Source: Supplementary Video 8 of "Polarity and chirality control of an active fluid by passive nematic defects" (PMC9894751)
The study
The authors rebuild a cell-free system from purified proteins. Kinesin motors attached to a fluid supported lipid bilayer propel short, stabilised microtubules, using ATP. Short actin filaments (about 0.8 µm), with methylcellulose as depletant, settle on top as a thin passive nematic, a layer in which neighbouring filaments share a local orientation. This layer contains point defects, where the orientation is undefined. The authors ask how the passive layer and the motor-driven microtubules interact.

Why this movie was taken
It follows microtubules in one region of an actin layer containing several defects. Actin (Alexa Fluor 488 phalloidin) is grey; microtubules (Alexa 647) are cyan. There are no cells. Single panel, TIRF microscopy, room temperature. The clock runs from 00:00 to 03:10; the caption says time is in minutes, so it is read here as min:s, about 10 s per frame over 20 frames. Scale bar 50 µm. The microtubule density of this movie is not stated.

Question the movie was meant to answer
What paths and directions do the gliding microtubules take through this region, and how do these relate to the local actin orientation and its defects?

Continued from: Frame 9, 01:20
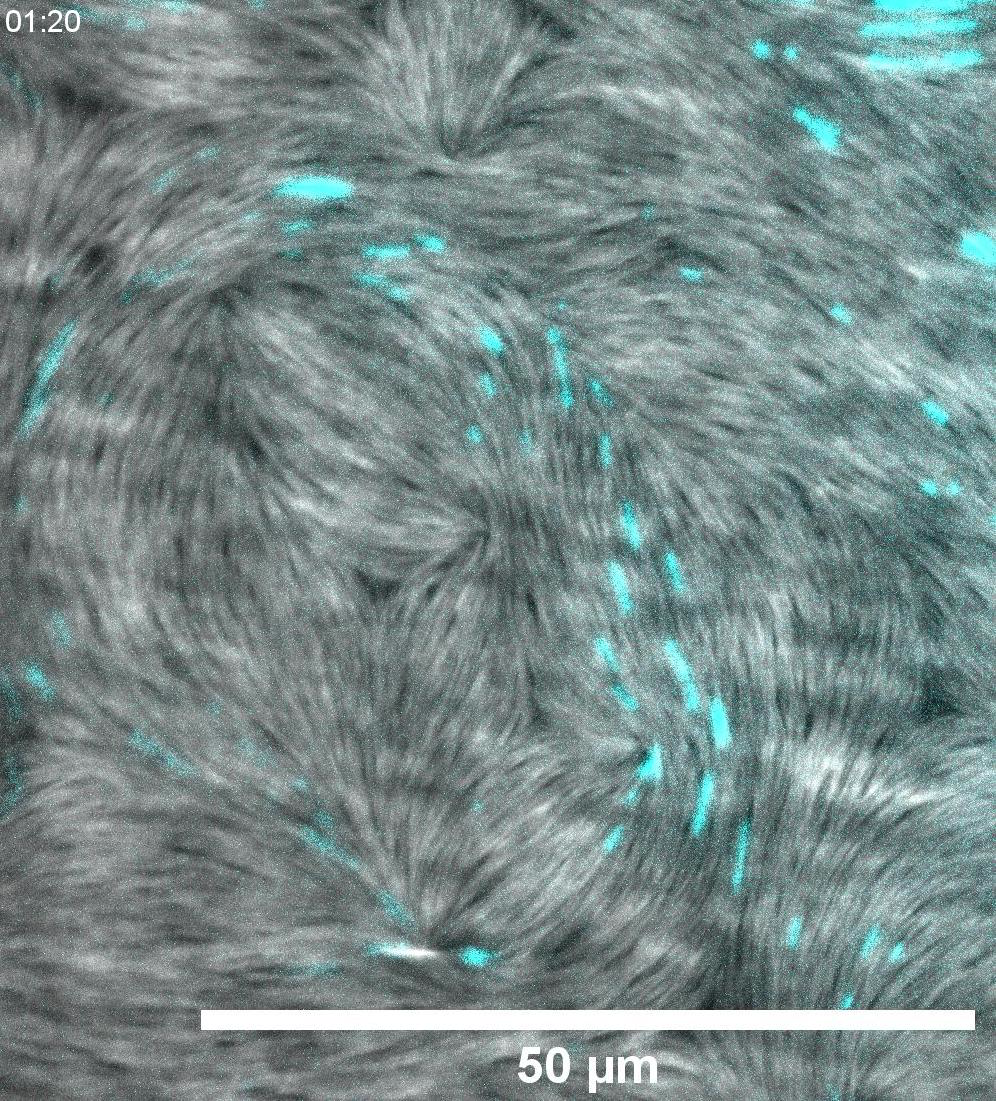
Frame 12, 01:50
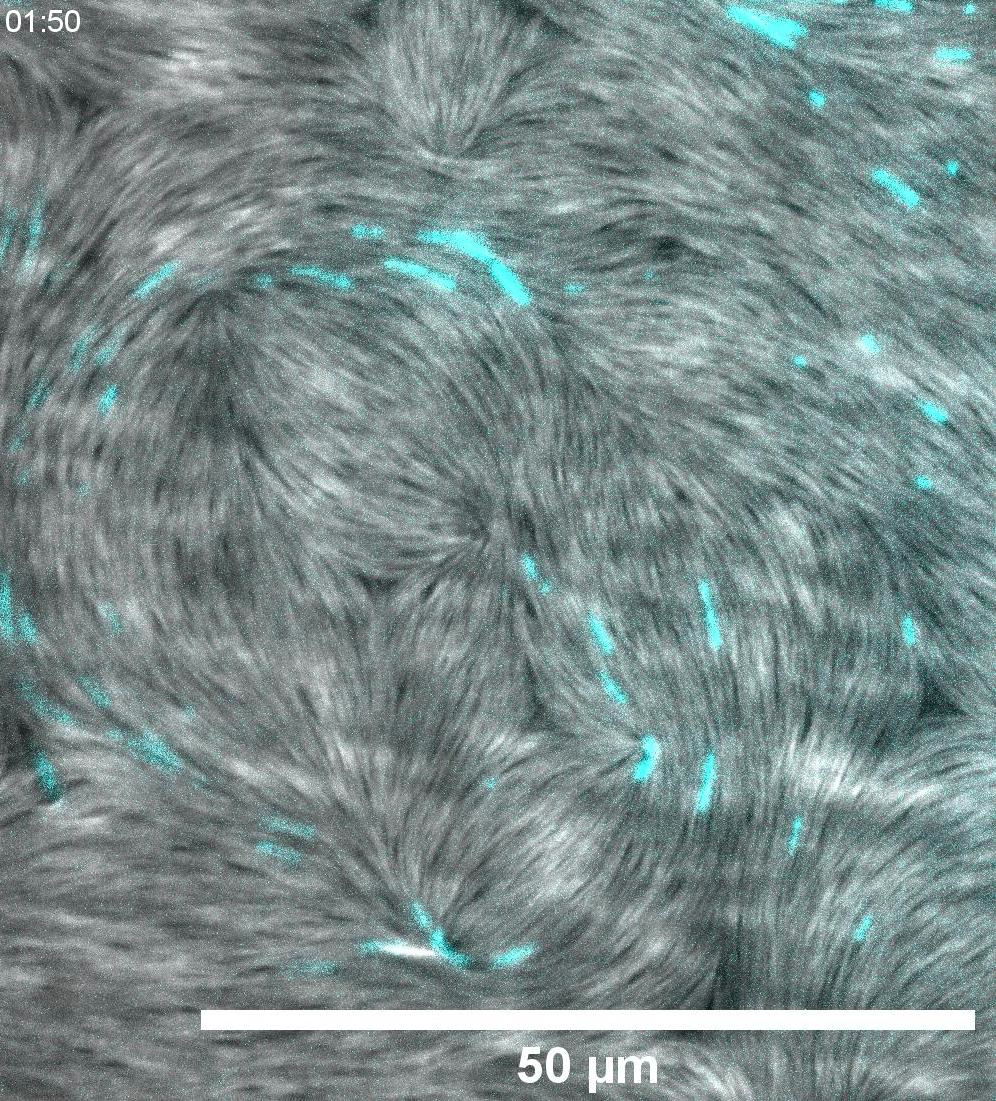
Kinesin keeps supplying the arch from the right flank. A bright cluster where the fork's lanes converge at 01:40 probably became the bent, roughly 8 µm group on the arch's right shoulder by 01:50, after advancing about 10 µm. Its members follow the turning actin end to end, which supports steering and the merging proposed earlier. The middle flank has largely emptied meanwhile, so supply comes in pulses.

At the lower-left core, microtubules came down the converging actin, and one now bends around the core with another just beyond it. Others had appeared between this core and the comet-shaped defect at 01:30. Together with microtubules along the left side, this suggests a one-way circuit: over the arch, down the left, past both cores and up the flank. If it closes, recirculation could help maintain the shared direction, but no microtubule has been followed all the way round.

Not everything near the comet moves on. Since 01:20 a short signal has stayed at its core, and the microtubule low on the flank beside it, nearly 4 µm long, has crept little more than 1 µm while others pass at about 1 µm/s. Both are probably stalled, from weak motor engagement or from obstruction where actin bends most sharply. The main defects and actin streak persist.

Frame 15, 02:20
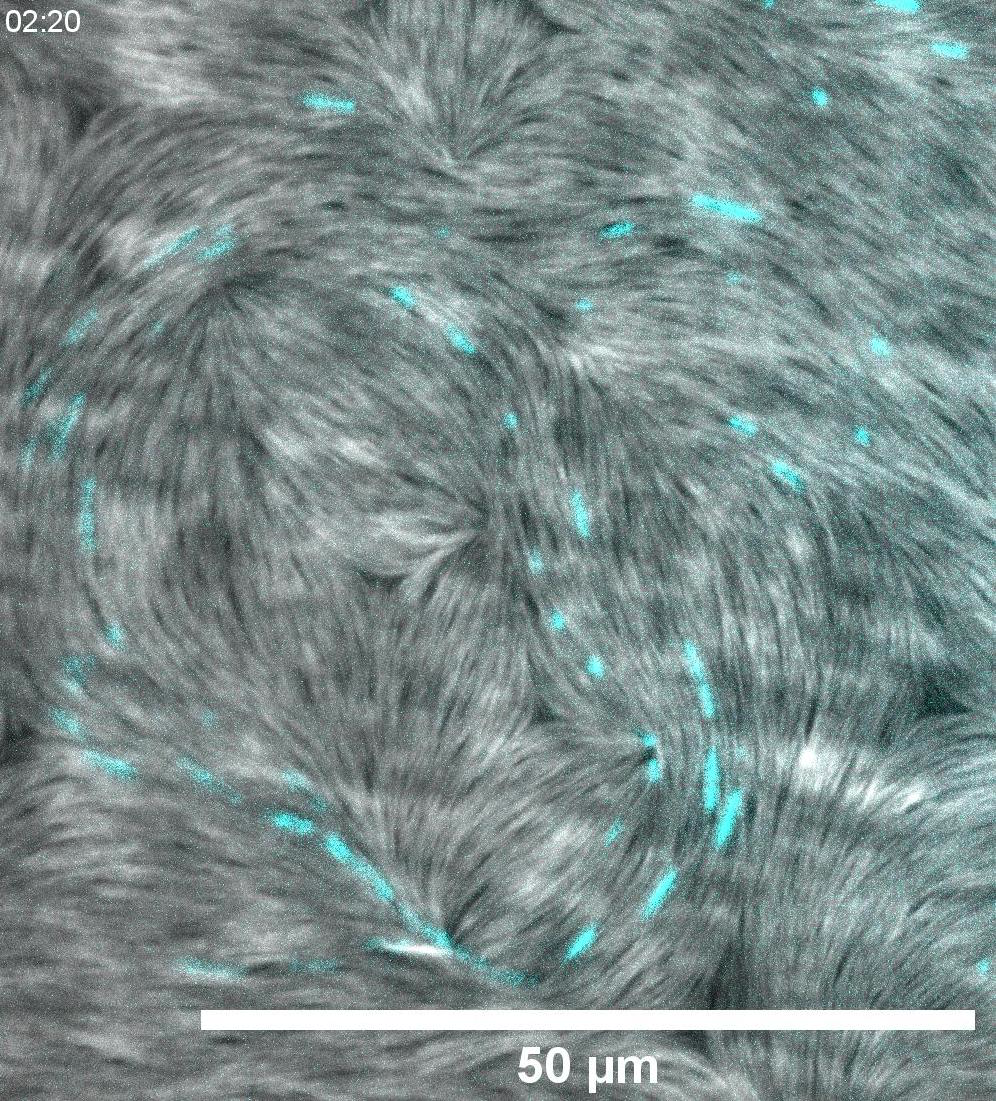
Kinesin keeps traffic moving around the proposed circuit, and this interval supports it: microtubules now line nearly the whole loop at once. The bright arch group advanced about 10 µm by 02:00, crossing the crest; microtubules then appear on the left shoulder and by 02:20 lower on the left side, as about 1 µm/s predicts. Weaker signal there, probably from uneven TIRF illumination, hides whether the group broke up. At the lower-left core, a long chain comes down the converging actin, while an arc of microtubules beyond it at 02:10 probably moved onto the lower right flank. A lap of roughly 140 µm would take about two minutes or more, and none has been followed fully.

The microtubule low on the flank stays stalled while others pass it. Near the outer lane, one that had been immobile since the start disappears between 02:00 and 02:10, so it was released or detached: arrest need not be permanent.

At 02:10 a bright actin strand pointed from the upper fan's core toward a passing microtubule and faded by 02:20, but this core was also bright at 02:00 with none nearby. Actin brightened beside the central core too without a microtubule on it, so traffic need not cause such changes. Cores and the lower-left streak persist.

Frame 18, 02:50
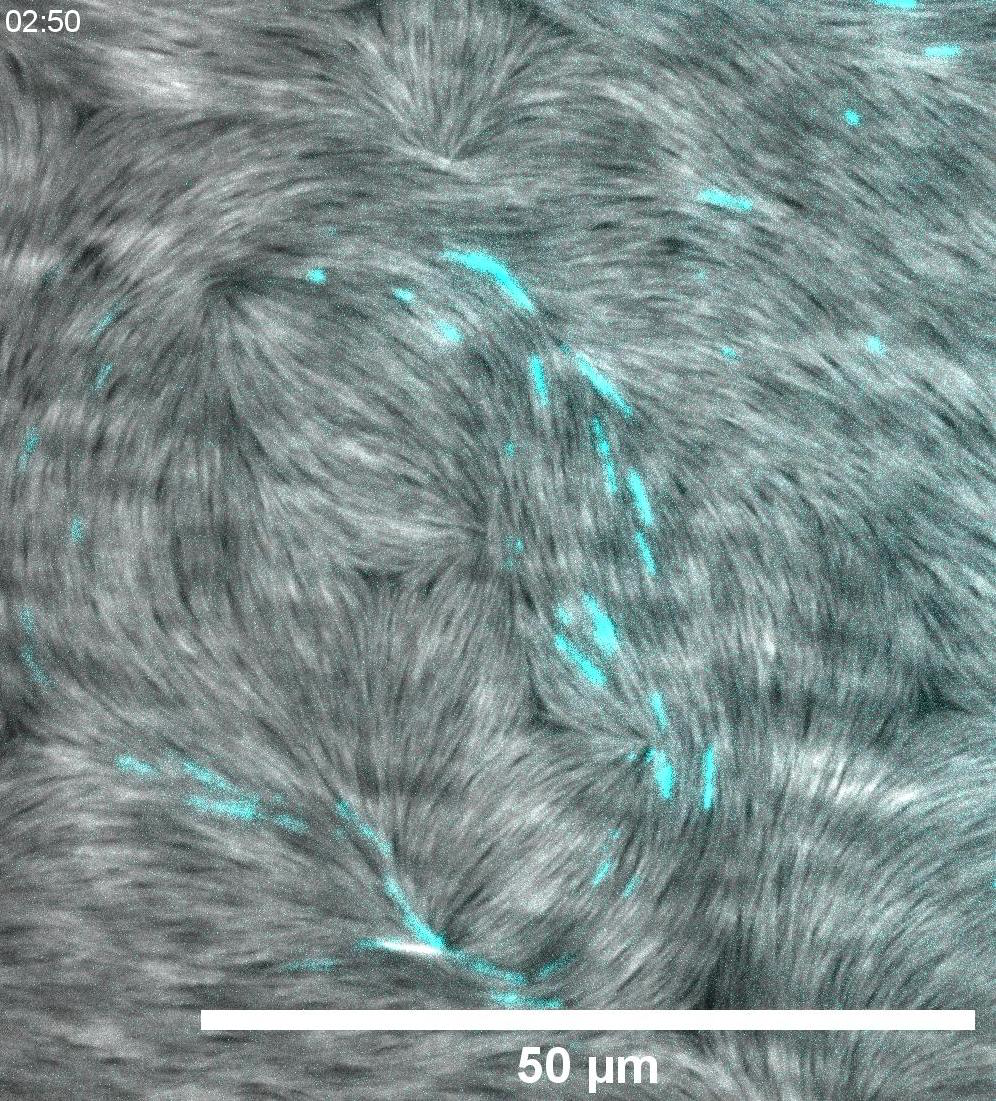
Kinesin carries a dense pulse of microtubules up the right flank while actin bends its path. A bright group rounds the comet's head at 02:30, and a roughly 10 µm chain forms at the fork by 02:40. By 02:50 a curved 7 µm bundle has turned onto the arch. It lies where that chain should have arrived but carries more signal than the chain did, so other microtubules probably joined it. At the comet core, groups pass and replace one another; beside it, the microtubule low on the flank has not moved. Traffic therefore slides around a stalled neighbour rather than queuing behind it.

The upper fan supplies the best test of direction. One microtubule, about 3.8 µm long throughout, approaches at 02:20, lies with its tip at the core at 02:30, and leaves on the far side at about 0.8–1 µm/s, running against the nearby arch traffic. Actin there thus sets an axis but not a one-way direction; the circuit's shared direction needs another source. Actin at this core is still bright at 02:50, after the microtubule has moved some 18 µm on, so brightening there is not tied to a microtubule being present. The main defects and lower-left streak persist.

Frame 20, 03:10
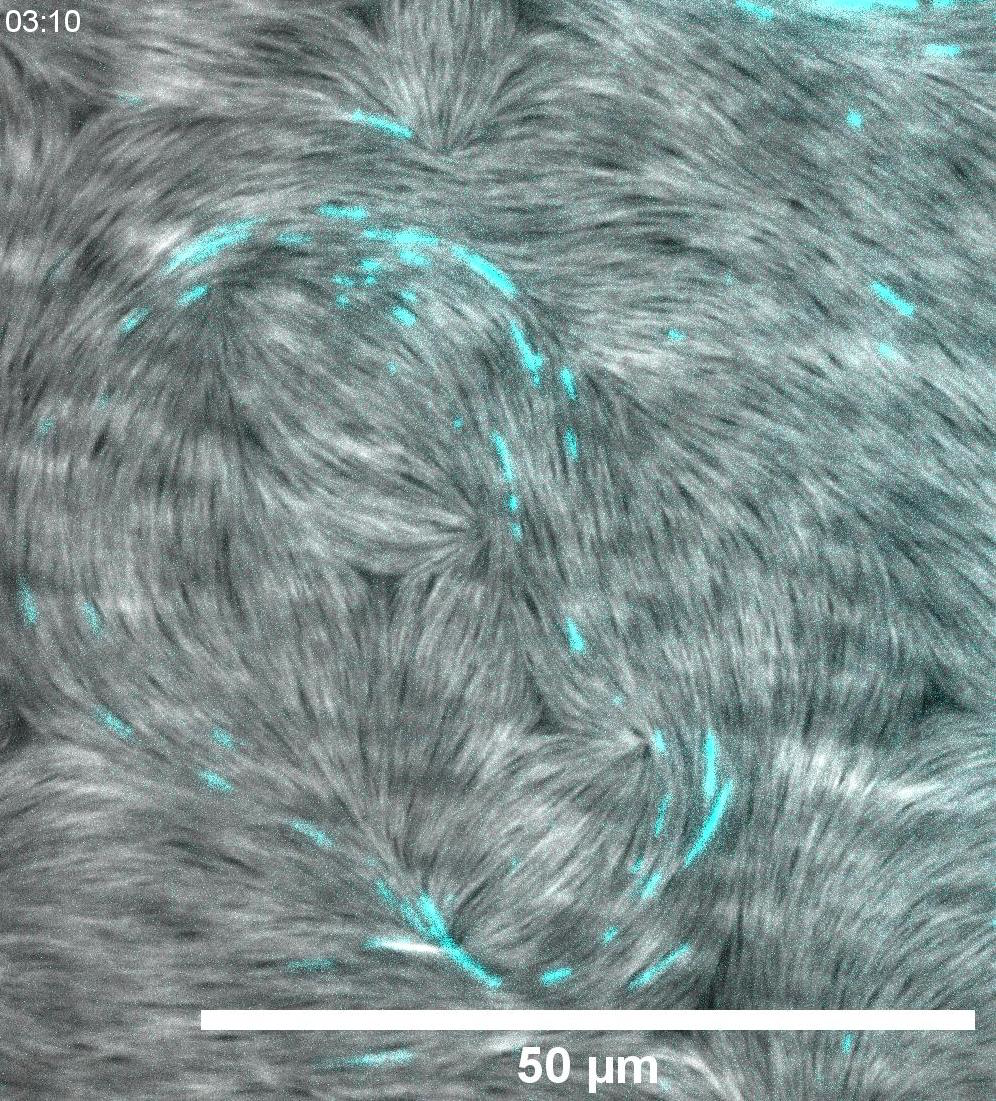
Kinesin carries the dense pulse around the arch, and actin guides it through the full bend. The bundle that had just turned onto the arch probably crossed the crest by 03:00 and reached the left shoulder by 03:10, at about 1 µm/s. More microtubules follow, several now side by side beneath the crest, while the middle flank has thinned out.

The microtubule that left the upper fan gives the cleanest track. Keeping its length of about 3.8 µm, it moves 6–7 µm per 10 s down the outer branch, away from the arch, and steepens with the actin. Opposite travel on neighbouring lanes reinforces that actin sets an axis, not a direction.

At the lower-left core, microtubules now extend straight through. Beyond it, a long one has begun to round the comet's head and lies end to end with the stalled microtubule low on the flank, which is still in place. A small, fading signal also remains at the comet core. Passage and arrest thus occur within a few micrometres of each other.

The defects and lower-left streak outlast three minutes of traffic. No microtubule has been followed around the whole circuit.

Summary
Kinesins anchored in the fluid bilayer use ATP to push microtubules along their axes, while the passive actin nematic resists being crossed and bends their paths. At 00:00 the actin already contained several defects and most elongated microtubules lay parallel to it; over the whole movie about 92% of them lie within 20° of the local actin, against 28% expected by chance. Traffic circulates one way around a loop of about 144 µm: up the right flank, over the arch, down the left, past the lower-left core and around the comet. Between frames the loop pattern advances about 11–12 µm, or 1.1–1.2 µm/s. Between 01:00 and 01:20 a 14 µm chain climbed to the fork and crossed the arch as a shorter bundle; another pulse crossed from 02:50 to 03:10. From 02:20 to 03:10 a microtubule of constant length ran the opposite way along the outer branch. One microtubule low on the right flank, beside the comet's head, stayed nearly still for at least the last two minutes, while others passed. The actin pattern shifted only as a whole, by about 1 µm, so traffic did not visibly remodel it.

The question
Largely answered. Microtubules follow the local actin axis, including its bends: the lower-right bundle turned between 00:00 and 00:20, and the arch bundle between 01:10 and 01:20. Near defects, most are redirected around or past the core (00:30–00:50, 01:50), and a few near the comet stall. The authors' close-up of a +1/2 defect likewise shows a bundle held at the core for minutes, then released along one path. Around the loop, travel is one-way in nearly every interval, but the outer branch carries opposite traffic, so actin sets an axis rather than a direction. In the authors' actin-free movie, microtubules glide without lanes and neighbours are almost unaligned, so actin is needed for the paths. This movie alone cannot exclude that earlier traffic helped shape the actin, and the 10 s interval prevents following any microtubule around the loop.

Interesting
1. *One-way flow on an apolar track.* The loop's shared direction may come from polarity sorting, entry points, recirculation or biased exit from defects. I am confident of the direction but unsure of its cause. Polarity-marked microtubules, imaged every second at several densities, could separate these; following complete laps would test recirculation.

2. *Arrest beside flow.* A microtubule low on the flank creeps by only about 1 µm in the last two minutes and a short signal lingers at the comet core, while neighbours pass at about 1 µm/s. Confidence in the flank stall is high; too few engaged motors or obstruction by sharply bent actin could cause it. Labelled kinesin, and comparing dwell times at and away from cores, would tell.

3. *Actin brightening and bundle shortening have uncertain causes.* The lower-left streak is present throughout, so it is probably a stable bundle. Briefer brightening at the fork and upper fan also occurs with no microtubule nearby, so compaction by traffic is only a weak possibility. The 01:00–01:10 chain gained signal per length, as overlap predicts, but by 01:20 the bundle lost signal, and the 02:50 bundle held more than its chain, so members also leave and join. Faster imaging with sparse two-colour microtubules, with and without ATP and at varied methylcellulose, would test both.

